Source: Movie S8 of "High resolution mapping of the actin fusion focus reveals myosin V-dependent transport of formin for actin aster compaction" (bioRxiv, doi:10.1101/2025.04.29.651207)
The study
The authors map proteins at the site of cell-cell fusion in Schizosaccharomyces pombe and examine the relationship between the formin Fus1, an actin filament nucleator, and the myosin V motor Myo52.

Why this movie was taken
Fus1 is normally made only during mating. Here, vegetative (mitotically growing) cells express a chimera, Fus1ΔIDR-FUSLC-27R-sfGFP, in which the disordered region of Fus1 is replaced by an aggregating FUS variant; it forms small foci outside mating. The cells also express Myo52-mScarlet-I. No drug treatment is stated. Two examples are shown side by side; rows, top to bottom, appear to be merge, green and magenta. The panels are unlabelled; from the tags, green should be the Fus1 chimera and magenta Myo52. Yellow arrowheads, added by the authors, mark dots of interest in single channels. Images were taken every 600 ms and playback is sped up 7.2-fold; no clock is printed. Scale bar 2 µm.

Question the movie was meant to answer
How do the Fus1 chimera and Myo52 signals behave over time, and how do their positions relate to each other?

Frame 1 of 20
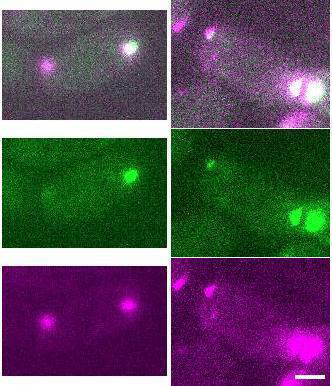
In these mitotically growing fission yeast, Fus1 and Myo52 meet outside their mating context. Formins such as Fus1 nucleate actin filaments and stay at the growing barbed ends, and Myo52, a myosin V, walks toward those ends carrying secretory vesicles. In mating cells, Fus1 gathers filaments into an aster that concentrates Myo52 and its cargo where the partners will fuse. In vegetative cells, cables built largely by the formin For3 normally guide Myo52 to growing poles and the division site. Here the chimera's FUS segment clusters Fus1 in place of its own disordered region, so the movie asks whether these clusters and Myo52 associate and move together.

At the start, the Fus1 chimera is already clustered and most clusters carry Myo52. In one example, a strong Fus1 focus overlaps Myo52 toward one end of what is probably a single cell, while a comparable Myo52 focus opposite has little Fus1, so Myo52 can accumulate without much chimera, perhaps on For3 cables. In the other, two large Fus1 clusters share one broad Myo52 mass, and a small Fus1 dot coincides with Myo52 farther away. Overlap alone cannot tell whether Fus1 filaments recruit Myo52 or Myo52 transports Fus1; slight offsets could reflect movement between channel exposures.

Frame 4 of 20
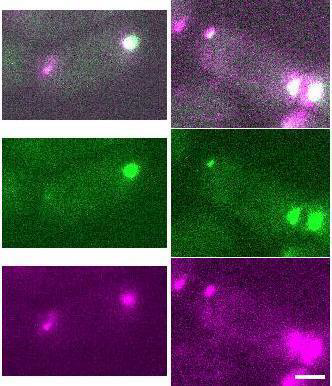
The large Fus1 clusters and Myo52 are now moving as units, which suggests physical coupling rather than chance overlap. Over about 1.8 s, the strong Fus1 focus in the first example shifts roughly 0.4 µm and its Myo52 moves the same way by a similar distance. Myo52 at the opposite end does not follow, instead stretching into an elongated, uneven patch, so whole-field drift is an unlikely cause. In the second example, the two large Fus1 clusters draw slightly apart while the shared Myo52 mass begins to show two lobes, as if each cluster holds its own motor pool. The small Fus1 dot barely moves and stays with Myo52.

Myosin pulling on actin nucleated by the clusters, or on neighbouring cables, could produce such shifts, though actin is not imaged and passive jostling remains possible. A faint Fus1 speck near the elongating Myo52 hints at small clusters there too, which would weaken the For3-only explanation.

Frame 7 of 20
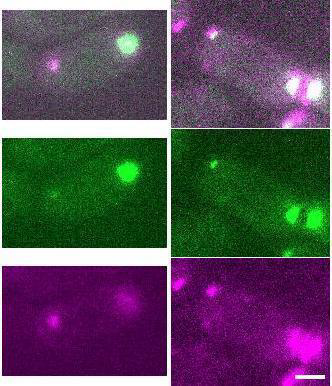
A faint Fus1 speck now proves to be a persistent partner of the Myo52 patch opposite the strong focus. Over about 1.8 s the two shift together by roughly 0.4 µm toward the cell interior, as the stretched Myo52 patch contracts into a compact spot. This weakens my first suggestion that Myo52 there sits only on For3 cables, since even very little chimera can accompany plenty of motor. Myo52 molecules spread along a short actin bundle and then regathering could explain the shape change, as could a tilting or out-of-plane structure.

At the strong focus, Myo52 dims and spreads while Fus1 looks larger. Because both signals broaden, the assembly has probably moved out of the focal plane rather than gained Fus1 and shed motor; display saturation would hide any fall in peak Fus1.

In the second example, the small Fus1 dot and its Myo52 creep about 0.2 µm together, while the large clusters stay nearly still and retain Myo52.

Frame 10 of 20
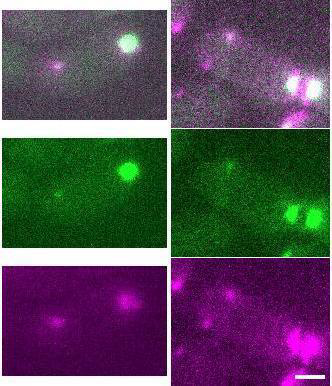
The small Fus1 assembly in the second example has switched from creeping to a directed run, and Myo52 travels with it. Over about 1.8 s Fus1 moves roughly 1.2 µm and Myo52 roughly 1.4 µm along the cell on nearly the same path, fastest in the middle of the interval, while the large clusters barely shift. A shared run with this timing strengthens the case for physical coupling and argues against field drift.

The average speed is about 0.7 µm/s, and the fastest step reaches about 1.0 to 1.3 µm/s, close to the 1.2 µm/s reported for Myo52 and its exocyst cargo (PMC3386988), so it fits Myo52 walking along actin with chimera attached. For3 dots carried by retrograde cable flow are reported to move more slowly, though cytoplasmic jostling is not excluded. Both signals dim along the way, so the assembly may be leaving focus. A nearby Myo52 spot has no clear Fus1 partner, so not all motor accumulations carry detectable chimera.

In the first example, the faint Fus1 speck and its Myo52 drift another 0.2 to 0.3 µm inward. At the strong focus, Myo52 sharpens and then spreads again without matching loss of Fus1, as expected from changing focus.

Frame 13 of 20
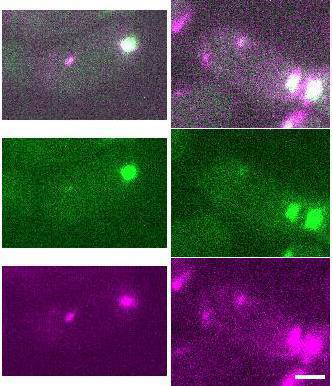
In the first example, the faint Fus1 speck and its Myo52 have now gone from slow drift to a directed run, so both examples show small paired assemblies in transit. Over about 1.8 s the pair covers roughly 0.9 µm toward the strong focus, slowing in the last step, while that focus hardly shifts. In the second example, the small pair continues another 0.8 to 0.9 µm toward the large clusters and also slows.

Both average about 0.5 µm/s, which again fits Myo52 walking along actin with Fus1 attached. Because myosin V walks toward barbed ends, filaments nucleated at the large clusters might serve as tracks, but For3 cables could too. Fus1 stays barely visible while Myo52 is clear, so little chimera seems to suffice for co-movement.

The Myo52 spot without detectable Fus1 shifts separately, in another direction, late in the interval, arguing against bulk flow. At the strong focus, Myo52 becomes compact again as Fus1 narrows, supporting refocusing rather than motor exchange.

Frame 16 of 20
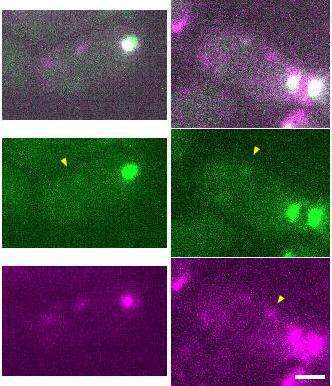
Part of the Myo52 now leaves the small Fus1 cluster behind in the second example, so their coupling looks reversible. Both signals still overlap early in the interval while Fus1 stalls; then the motor signal is in two parts, one still on Fus1 and one about 1 µm ahead, and 0.6 s later the leading spot lies about 2 µm from Fus1, roughly midway to the large clusters. The Fus1 dot advances only about 0.3 µm over the interval, with weak Myo52 left on it. Exposure lag is unlikely to produce so wide a gap.

The last step is about 1.1 µm, or 1.8 µm/s, faster than the average joint run, which fits motor released from a load or tether and walking toward barbed ends near the large clusters. A different Myo52 particle entering focus remains possible, since weak Myo52 already lay ahead.

In the first example, the pair is still travelling. Myo52 stretches, dims and advances roughly 1.2 µm, and a dimming Fus1 speck follows for about 1 µm on the same path. At the end their centres differ by no more than a few tenths of a micrometre, so separation is not yet established there. Weak, diffuse Myo52 remains at the cell end the pair left. Large clusters stay nearly still and retain Myo52.

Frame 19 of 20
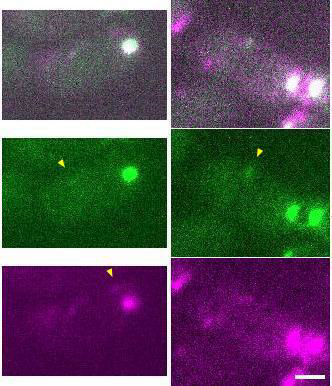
The leading Myo52 now runs to the large clusters, strengthening the reading that it detached from the small Fus1 cluster and kept walking. In the second example it covers roughly 1 µm per 0.6 s and merges with the large clusters' motor pool, after which it cannot be followed. Fus1 stays behind, drifting only about 0.3 µm and still visible beside weak Myo52, so fading cannot explain the separation.

The first example makes a similar break: faint Myo52 jumps ahead over two steps at a little over 2 µm/s, stopping short of the strong focus. Residual Myo52 slips back about half a micrometre, and the chimera, briefly lost, is just detectable again in the same place, so the two may recoil together. These steps are about three to four times faster than the average joint run but only about twice its fastest step, so a load or tether from Fus1 is possible rather than shown. Travel toward large Fus1 clusters fits tracks with barbed ends there, though actin is unseen. Other weak Myo52 patches trail behind, so the leader could be a particle that passed the cluster rather than one released from it.

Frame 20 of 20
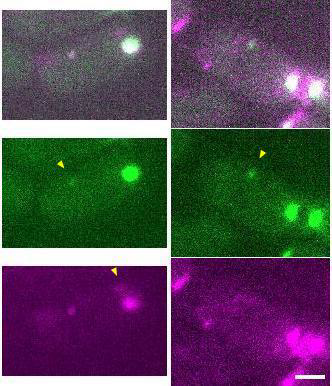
Fus1 outlasts the departure of Myo52 in both examples. In the first, the chimera sharpens into a clear though faint speck, and the residual Myo52 gathers into a compact spot on top of it. Both signals sharpen together, so this is probably a return to focus; the earlier fading of Fus1 was therefore probably not loss of the cluster, which makes the separation more secure. Only part of the motor left. The leading Myo52, still faint, advances about 0.4 µm in 0.6 s and now sits beside the strong focus, slower than its earlier jumps, as if nearing the end of its track.

In the second example, Fus1 also sharpens but moves only about 0.2 µm, while Myo52 near it stays weak and diffuse, as expected after motor release. Large clusters retain Myo52. Together, the examples suggest Myo52 can carry small Fus1 clusters and then let go, though actin remains unseen.

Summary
Formins such as Fus1 nucleate actin filaments, and myosin V motors such as Myo52 walk toward the filaments' barbed ends. In these vegetative cells, chimeric Fus1 forms large clusters rich in Myo52 and small ones paired with Myo52. The large clusters shift only slightly over 11.4 s and keep their motor. The small pairs creep together at first (0–3.6 s). In the second example the pair then runs together at about 0.6 µm/s on average, with a fastest step near 1.0–1.3 µm/s (3.6–7.2 s), and the first example follows (5.4 s to about 8.4–9 s), each moving toward large Fus1 clusters. Myo52 moves ahead of a stalled small Fus1 cluster at 8.4–9.0 s in the second example and by 10.2 s in the first. By 10.2 s the leading Myo52 has merged with the large clusters' pool in the second example. In the first it is beside the strong focus by 11.4 s, while some motor stays with Fus1. Probably Myo52 carries small Fus1 clusters along actin, releases them and continues toward barbed ends near large clusters. Actin is unseen here, so the tracks are inferred; in a companion movie with labelled actin, a chimera dot does run along a cable.

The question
The Fus1 chimera and Myo52 overlap, move together and then partly separate, with Myo52 leading. The movie answers this partly. Co-movement is clear: paired signals shift between frames 1 and 7 and run together by frame 13. Separation is clear in the second example, where frame 16 shows Myo52 about 2 µm ahead of lagging Fus1 and frame 20 still shows Fus1 behind. It is less certain in the first, where Fus1 and Myo52 are still nearly together at frame 16, Fus1 is lost at frame 18 and returns faintly at frames 19–20, with residual Myo52 on it. That Myo52 transports Fus1 is the best reading, but two examples without actin labelling or motor loss cannot prove it, and particle identity across fast steps is inferred.

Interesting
1. Leading Myo52 takes steps of about 1.8 to a little over 2 µm/s, three to four times the average joint run but only about twice its fastest step. Fus1, perhaps still holding a filament, may act as a brake. Against this, the chimera dot on the actin cable in the companion movie moves at more than 2 µm/s, so carrying Fus1 need not be slow. Low confidence; steps are few. Faster imaging with many tracks, and a chimera unable to bind actin, would test this.

2. Myo52 release looks partial: in the first example some motor stays with Fus1 at frame 20, and in the second weak Myo52 stays on Fus1 as the leader departs. Clusters may hold several motors, only some of which let go, or the leader may be another particle passing by. Low to moderate confidence. Photoconverting Myo52 on one cluster would distinguish these.

3. The two large Fus1 clusters remain separate, their centres moving from roughly 1.4 to 1.8 µm apart, half of it in the first 1.8 s, and each seems to keep its own Myo52. They may be too heavy or firmly anchored to move far, or lie in neighbouring cells. Low confidence; 11 s is short. Membrane and actin markers, longer imaging and actin depolymerisation would help.

